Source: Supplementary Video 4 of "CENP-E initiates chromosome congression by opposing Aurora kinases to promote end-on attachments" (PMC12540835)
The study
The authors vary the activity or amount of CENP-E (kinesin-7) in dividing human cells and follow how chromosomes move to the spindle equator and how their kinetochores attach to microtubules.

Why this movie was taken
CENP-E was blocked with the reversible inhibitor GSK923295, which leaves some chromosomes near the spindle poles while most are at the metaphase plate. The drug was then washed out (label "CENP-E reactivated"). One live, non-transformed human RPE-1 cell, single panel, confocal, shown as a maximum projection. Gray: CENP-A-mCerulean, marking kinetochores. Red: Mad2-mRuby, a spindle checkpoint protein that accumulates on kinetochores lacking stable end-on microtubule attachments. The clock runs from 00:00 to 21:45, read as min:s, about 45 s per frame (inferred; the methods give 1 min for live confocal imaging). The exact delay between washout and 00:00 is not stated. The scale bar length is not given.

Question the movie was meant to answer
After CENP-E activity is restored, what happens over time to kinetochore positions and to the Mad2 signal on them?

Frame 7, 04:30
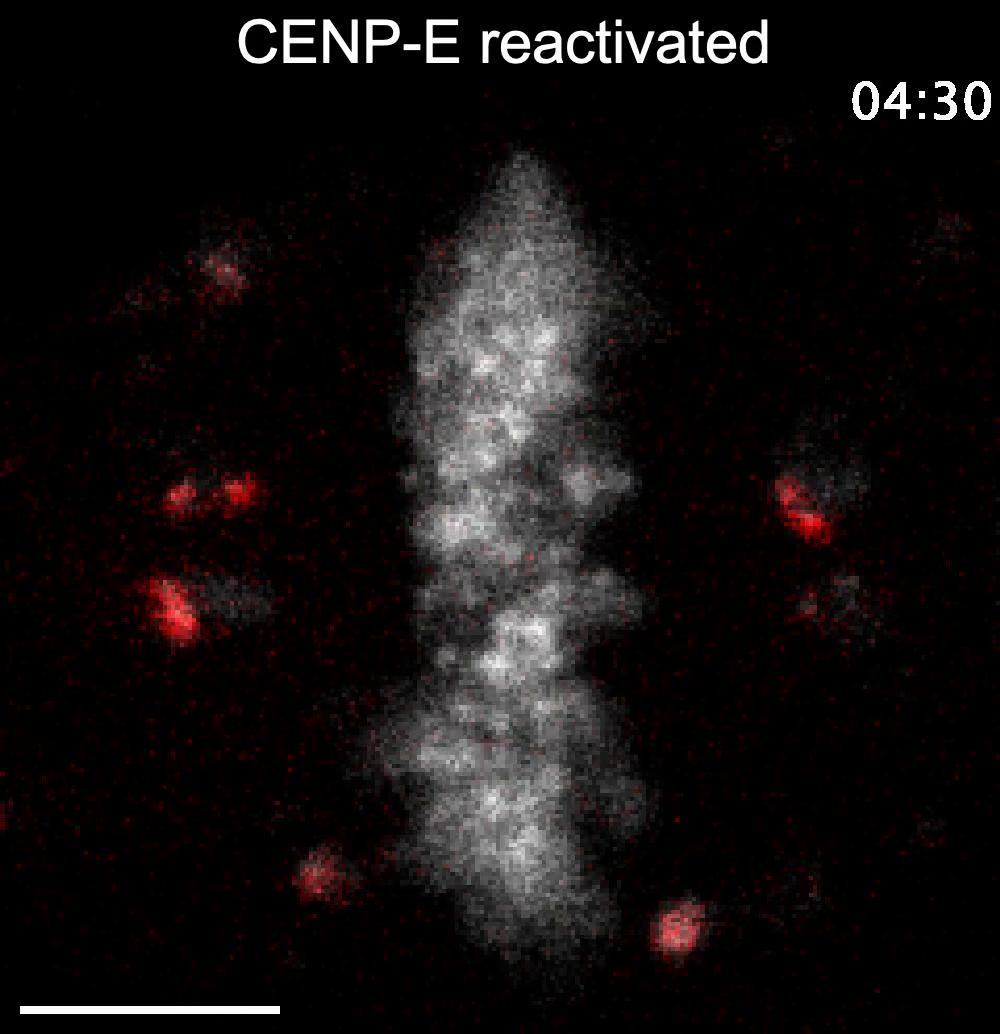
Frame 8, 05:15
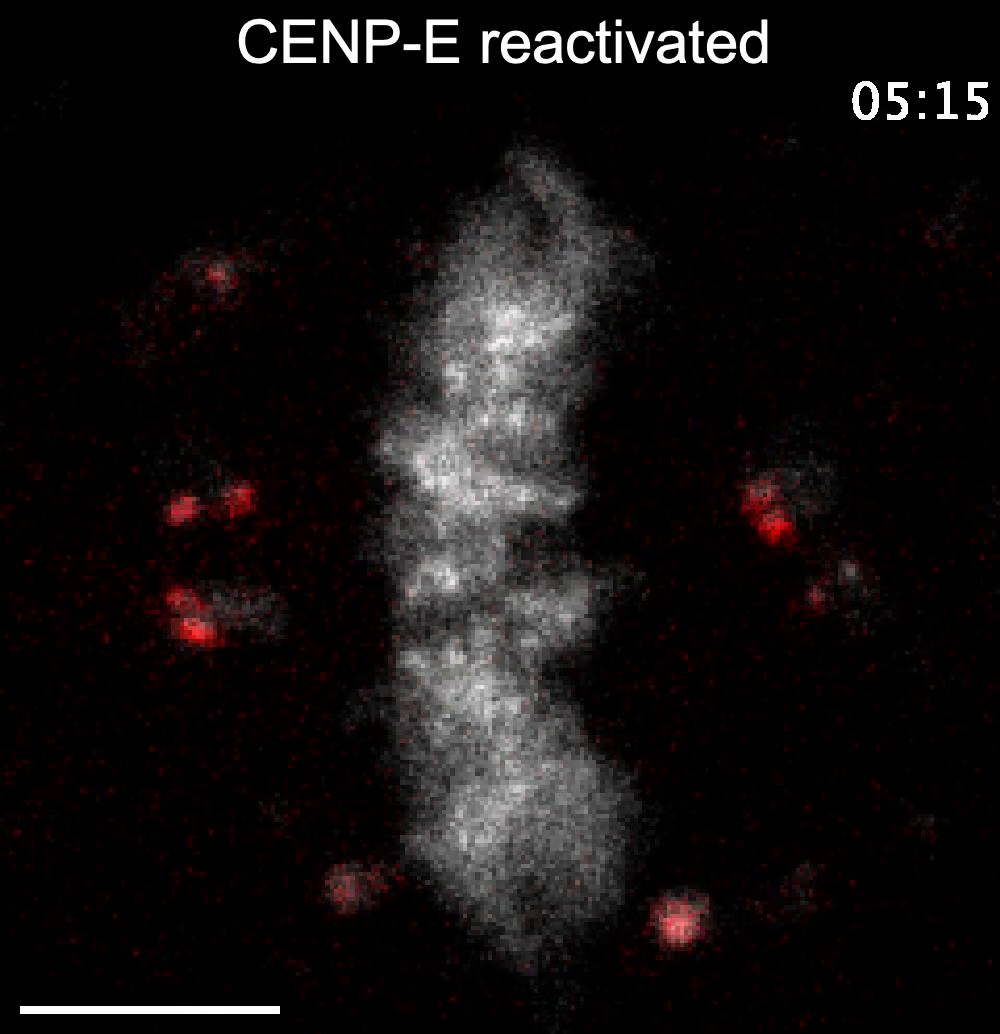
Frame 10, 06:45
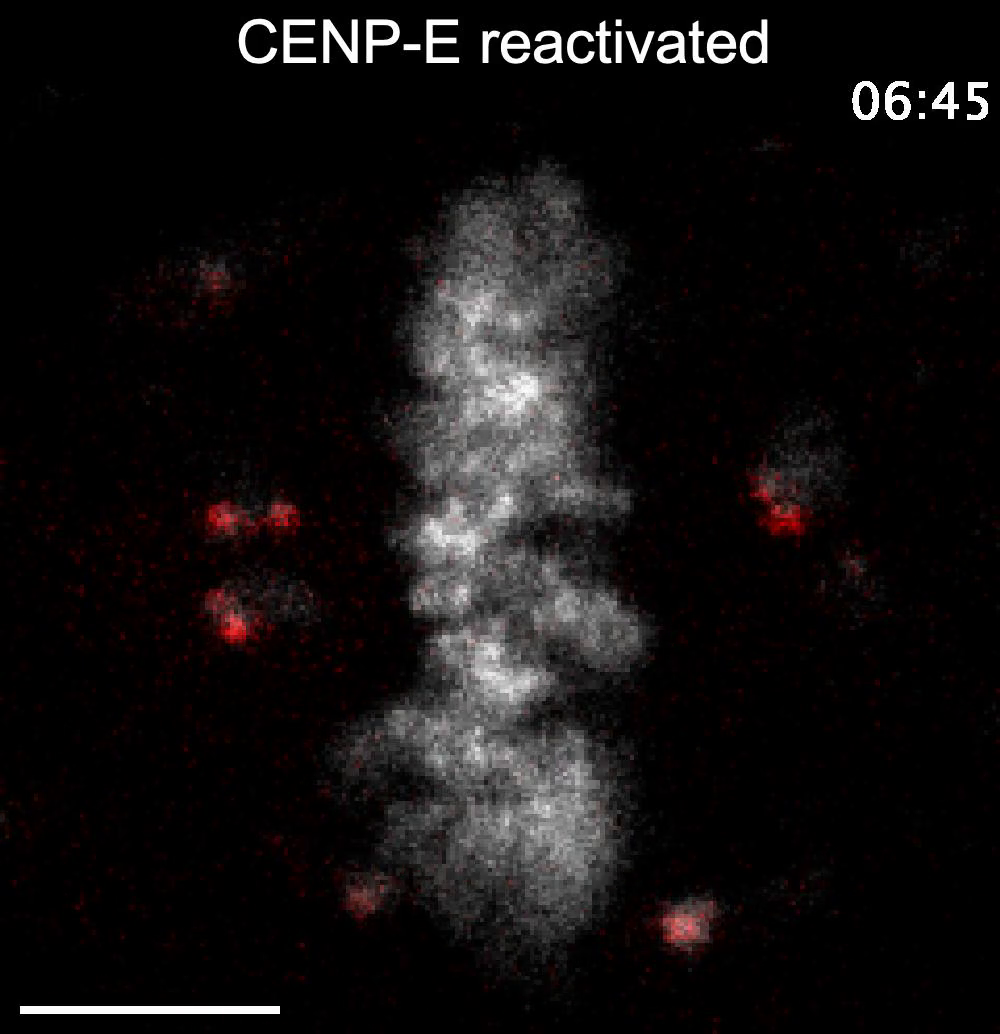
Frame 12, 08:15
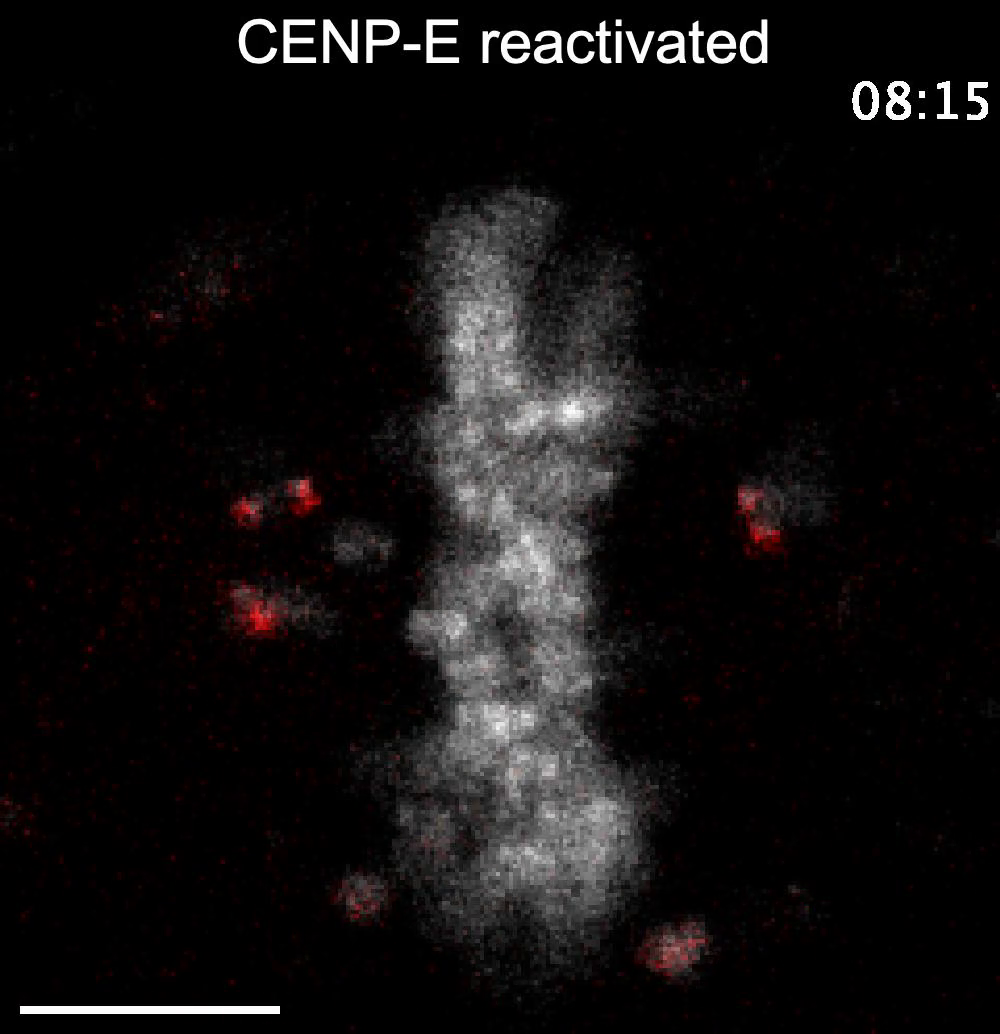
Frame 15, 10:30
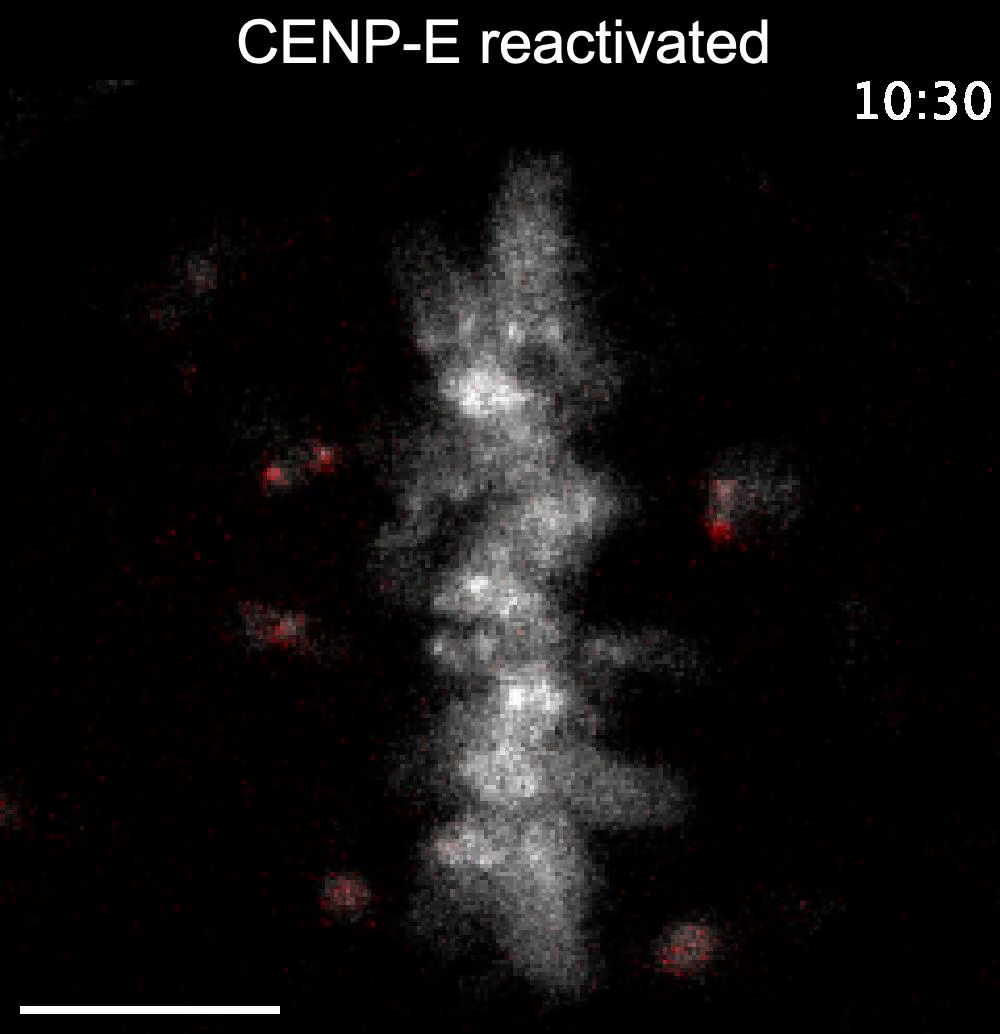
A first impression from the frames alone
The sister that ends up leading with Mad2 may already be the Mad2-richer one minutes before the pair turns toward the spindle axis. Seen: while the two foci lie nearly parallel to the plate (about frames 11-19), the same end of the pair carries the stronger Mad2 in most frames. The other end looks paler, with relatively more CENP-A. The foci look more equal in frames 16 and 20-23. The pair then tilts, and from about frame 27 only the plate-facing focus keeps compact Mad2; by continuity it seems to be the originally stronger end. The notes date this asymmetry to 19:30. Inference: the sisters may differ in attachment or corona size before one faces the far pole, so an early difference could decide which one leads and which attaches first. Global bleaching cannot create a difference between sisters, but depth differences can.

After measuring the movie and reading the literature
Mad2-richer sister seen in front after turning
In one human cell recovering from CENP-E block, in 2 of 2 chromosome pairs that turned toward the equator the sister kinetochore that ended up in front had already carried more of the checkpoint protein Mad2 beforehand, but the difference nearly vanished during the turn, and two pairs cannot show that it decides which sister leads.

When CENP-E is switched back on, chromosomes stranded at a pole lose Mad2 and move to the equator. The first reader noticed that, in the right-hand pair, the sister that finally leads with Mad2 seemed to be the Mad2-richer one minutes before. Whether this early difference decides the lead could not be tested: that needs many pairs, the 3D stack and an attachment marker.

The observation itself is in the pixels. The sisters start almost equal (1.05-1.16, frames 4-6). From frame 7 to frame 19 the future leader is richer in 13 of 13 frames, about two-fold on average. Noise, saturation and bleaching do not explain it, and depth would predict the opposite CENP-A difference. Positional continuity favours unchanged identities at every step to frame 26, the weakest in the turn being a 48 degree rotation at frames 24-25.

One point is added. Early on, the rich sister sits on the pole side; the pair then lies parallel to the plate and turns until that sister faces the equator. In this pair the early imbalance was not made by facing the far pole.

Several measurements go against the larger claim. In frames 20-25, during the turn, the sisters are nearly equal again, so the final state could be a second asymmetry. From frame 27 its extremeness is partly clipping, since the background has fallen to zero. In the left lower pair the future leader is also richer beforehand (1.40-3.51, frames 7-12), but it was already nearer the plate, and the foci overlap at frame 13. The left upper pair, axial from the start, has no stable bias until frame 17 and still ends with a Mad2-rich leader. The right lower pair leads Mad2-rich from frame 1 and shows no turn.

The counts are therefore: leader Mad2-rich at the end, 4 of 4 pairs; richer before a turn, 2 of 2; starting on the pole side, 1 of 2; all in one cell.

The simplest reading is unequal conversion: one sister attaches first and trails toward its near pole, and the Mad2-rich sister is left facing the equator. Attachment is inferred; no microtubules are labelled.

The paper enlarges a different pair from this cell. Its Supplementary Fig. 4c plots sister Mad2 differences as snapshots with both signs, not followed to the later leader; a reviewer's related request was declined. Mono-oriented pairs led by a laterally bound sister, and pairs with Mad2 on one sister, are established. What is left as new is the time order in two pairs: a small new case of a known kind.

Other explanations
1. Two separate asymmetries: a transient early one, then a position-driven one in which the plate-facing sister converts last (30%). For: near equality in frames 20-25; left upper pair gains its bias only at frame 17; left lower rich sister already plate-facing. Against: same sign before and after in 2 of 2 turning pairs. Not separable from the favoured view here.
2. Intrinsic difference in corona size or Mad2 loading (about 6%). For: lasts about 9 min. Against: ratio near 1.1 in frames 4-6 and again at the turn.
3. Depth/focus artefact (about 4%). Against: B has more local CENP-A/chromatin signal yet less Mad2; maximum projection; 13 of 13 frames. Planes 0.5 µm apart (stated for the paper's live confocal settings) may explain scatter and perhaps the step at frames 19->20, where gray brightens at both foci.
4. Identity swap in frames 19-26 (about 5%). Against: swap cost is at least 3.5 times higher at each step. A full turn through z within one 45 s gap is not strictly excluded. The left lower pair is weaker: foci overlap at frame 13.
5. Bleaching or display scaling: cannot make sisters differ in frames 7-19; it does inflate ratios after frame 26.
6. Chromatic shift: red offset from gray about 3-4 px in each axis, small beside 32-45 px spacing.

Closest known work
Nearest: PMC12540835 (opened), the source. Same cell; Supp. Fig. 4c has snapshot sister differences of both signs. Left as new: the time order in single pairs and the link to which sister later leads.
PMC4282051 (opened): mono-oriented pairs congressing with the leading sister laterally bound, citing Kapoor et al. 2006; says orientation alone cannot tell this from biorientation. Same geometry; no sister-resolved Mad2 history in passages read.
PMC4081566 (correction to Shrestha and Draviam 2013, opened): scores lateral pairs with both, one or neither sister Mad2-positive in monopolar spindles. Same unequal sisters; no leader.
PMC7475649 (review, opened): CENP-E at the leading kinetochore powers transport.
PMC10474297 (opened): CENP-E and corona stripping; no sister asymmetry in passages read.
PMC12540731 (companion, opened) and PMC5372006 (review, opened): no Mad2 sister history in passages read.
PMC5461026 (Kuhn and Dumont 2017) could not be opened. Older newt/PtK Mad2 work is known from memory only.

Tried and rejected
Label swap tested step by step: never cheaper in frames 4-26; frames 27-30 give no test because B has no red. Depth: local CENP-A goes the wrong way. Saturation and noise: negligible in frames 7-19. Chromatic offset: too small. Method bias toward unequal sisters: the left upper pair, measured the same way, straddles 1 in frames 8-16, while the right lower pair shows a strong difference that is plain by eye. Late ratios above 8 discarded as clipped. Some automatic peaks were neighbours or crop edges, so seeds were set by hand. Searches gave no sister-resolved Mad2 tracking tied to the later leader.

